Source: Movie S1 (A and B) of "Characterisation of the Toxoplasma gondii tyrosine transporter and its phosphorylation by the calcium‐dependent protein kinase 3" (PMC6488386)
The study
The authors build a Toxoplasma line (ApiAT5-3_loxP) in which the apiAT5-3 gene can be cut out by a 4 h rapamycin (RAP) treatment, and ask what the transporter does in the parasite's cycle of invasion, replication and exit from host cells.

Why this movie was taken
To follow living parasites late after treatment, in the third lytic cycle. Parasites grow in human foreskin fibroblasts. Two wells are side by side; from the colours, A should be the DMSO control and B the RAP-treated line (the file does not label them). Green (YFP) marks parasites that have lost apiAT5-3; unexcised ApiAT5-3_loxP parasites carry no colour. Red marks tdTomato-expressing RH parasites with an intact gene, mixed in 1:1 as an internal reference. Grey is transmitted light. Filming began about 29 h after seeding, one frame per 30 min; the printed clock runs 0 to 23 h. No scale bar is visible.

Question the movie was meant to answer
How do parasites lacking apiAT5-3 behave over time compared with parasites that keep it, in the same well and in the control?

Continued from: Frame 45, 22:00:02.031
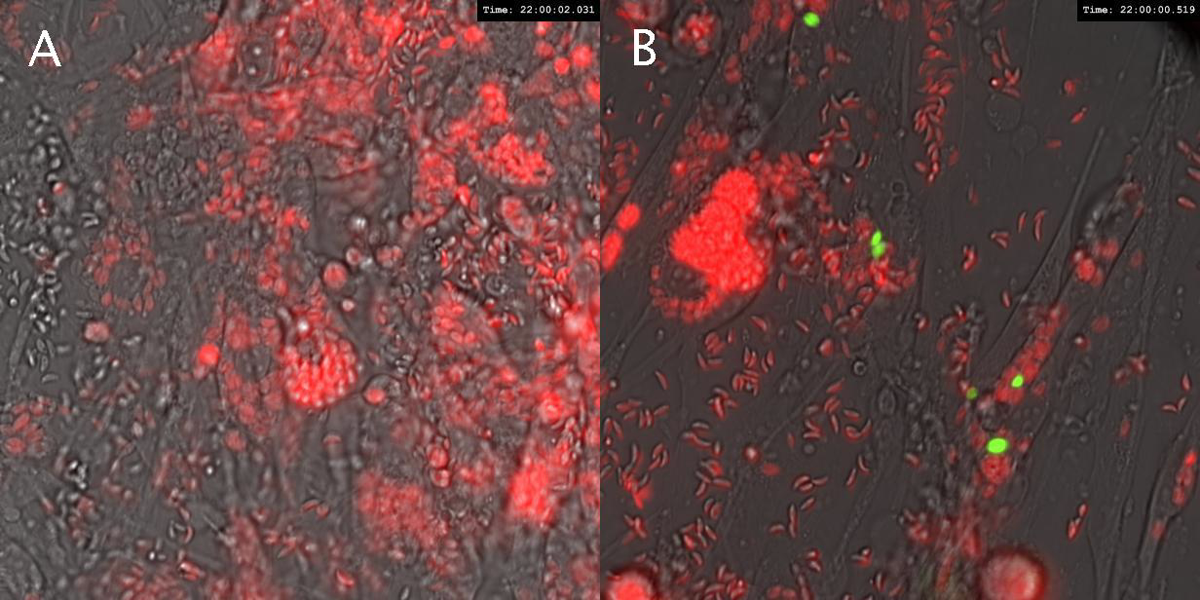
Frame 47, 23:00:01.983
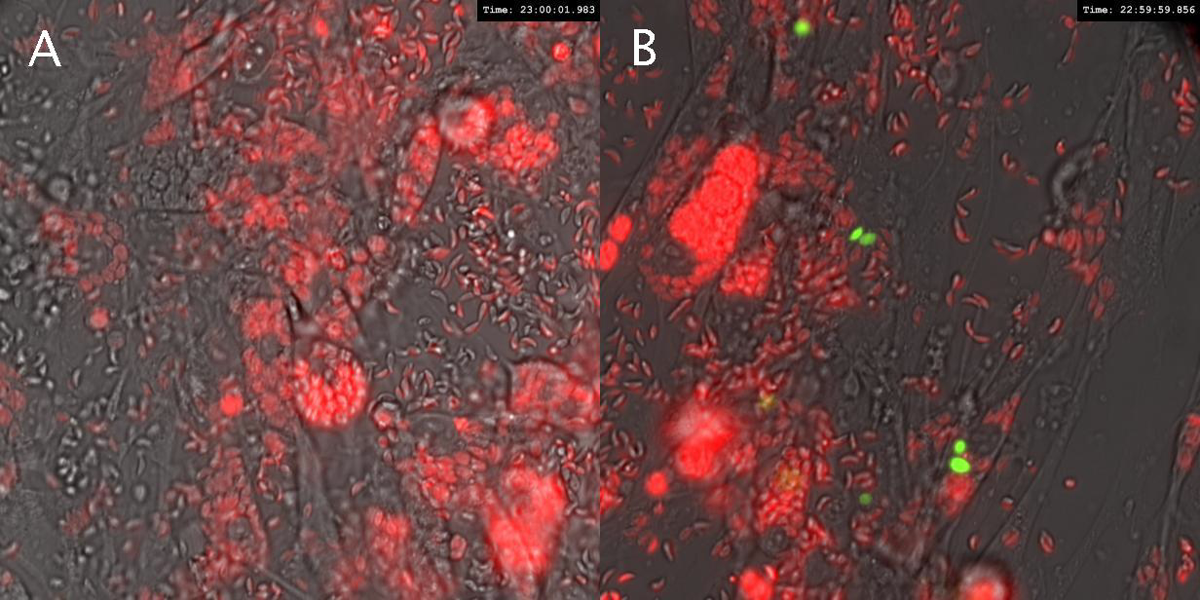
Parasites that keep apiAT5-3 are still leaving hosts as the movie ends. In the control, a broad field of uncoloured and tdTomato crescents opens between the remaining vacuoles by 23 h. The nearby rounded host regains a sharp rim around its parasites, so the possible rupture I raised at 22 h was another reversible relaxation. In the RAP well, a smaller rosette separates from the large tdTomato mass, which stays packed, and infected hosts move in below it among crescents.

The YFP parasites again form no rosettes. The compact oval, about a third larger in area than at 8.5 h, and a smaller body close up until they touch, an encounter rather than division; the oval's tdTomato partner, once of about its size, is a full rosette. The close pair stays two. A sharp YFP body that arrives at 22.5 h is lost among tdTomato parasites, where two dim, mottled patches appear by 23 h; defocus or damage could explain them.

Twenty-three hours spans about three RH cycles, so division is arrested or severely slowed without apiAT5-3. Other work identifies ApiAT5-3 as a tyrosine transporter whose loss nearly stops growth unless tyrosine is raised to about 1 mM or more (PMC6386423), making amino-acid starvation a plausible cause. Egress and reinvasion remain untested here.

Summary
Toxoplasma tachyzoites divide inside a vacuole within a fibroblast, then break out to infect neighbours. At 0 h, about 29 h after seeding, tdTomato parasites with an intact gene already filled rosettes in both wells, and granular clusters of uncoloured ApiAT5-3_loxP parasites were present in the control. These vacuoles emptied in succession. In the RAP well, tdTomato parasites spilled out by 7 to 8 h, 13 h, 15.5 h and 18 h. In the control, they did so from 8 to 9 h onward, and uncoloured parasites joined them by 9 and 12 h. Fibroblasts packed with parasites soon after these releases (control from 9.5 h, RAP well from 18 to 19 h) were probably mass reinvasions, and some such hosts soon contracted or ruptured.

YFP parasites lacking apiAT5-3 stayed as single bodies or apparent pairs throughout. Their changing numbers in the field reflected carriage by moving hosts, defocus and perhaps loss. Infected fibroblasts repeatedly rounded up, and some respread. Other work identifies ApiAT5-3 as a tyrosine transporter whose loss nearly stops growth unless tyrosine is raised to about 1 mM or more (PMC6386423), so amino-acid starvation probably explains the stall, but the movie does not test this.

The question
The movie answers partly. It clearly shows a growth difference: YFP parasites form no rosette from 0 to 23 h, about three usual division cycles, while tdTomato parasites in the same well fill vacuoles and exit. The best comparison starts from equal size: a YFP body and a small tdTomato body travel together from 8.5 h, and by 23 h the tdTomato one is a rosette while the YFP one is a single cleft-looking oval about a third larger. In the control, uncoloured parasites that keep the gene reach large numbers and egress (9 and 12 h). Division without apiAT5-3 is therefore arrested or severely slowed.

Egress and reinvasion cannot be judged, because no YFP vacuole matured. Survival is also uncertain: some bodies stay sharp, others dim or disappear. Few YFP parasites were filmed, in one field without complementation.

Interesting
1. Some YFP parasites keep a lengthwise cleft for hours; one is cleft at 0 h and still two-part at 21.5 h. It may have stalled after one division or late in daughter separation. Confident of the persistence, unsure of the stage. Staining IMC1 and DNA would show it, and restoring the gene or adding tyrosine would test viability.

2. At 15 h, one contracted fibroblast appears to hold YFP and tdTomato parasites together. The tdTomato bodies that stay beside the YFP ones then go from apparently single (15.5 h) to paired (17.5 to 18.5 h) and larger, while the YFP ones do not change. If they share the cell, the defect belongs to the parasite rather than its host. Moderate confidence, because cells may overlap. Confocal imaging of doubly infected hosts, counting parasites per vacuole, would test this.

3. Infected hosts round up before some releases (7 and 15.5 h), yet others round and relax (RAP well, 3.5 to 5 h; control, 20 to 23 h). One rounded host looked split in two at 15.5 h, so some rounding may be mitosis; parasite load or host stress may cause the rest. Confident of the rounding, unsure of its cause. Faster imaging with calcium, DNA and membrane-integrity reporters, plus egress inhibitors, could separate egress, division and host lysis.

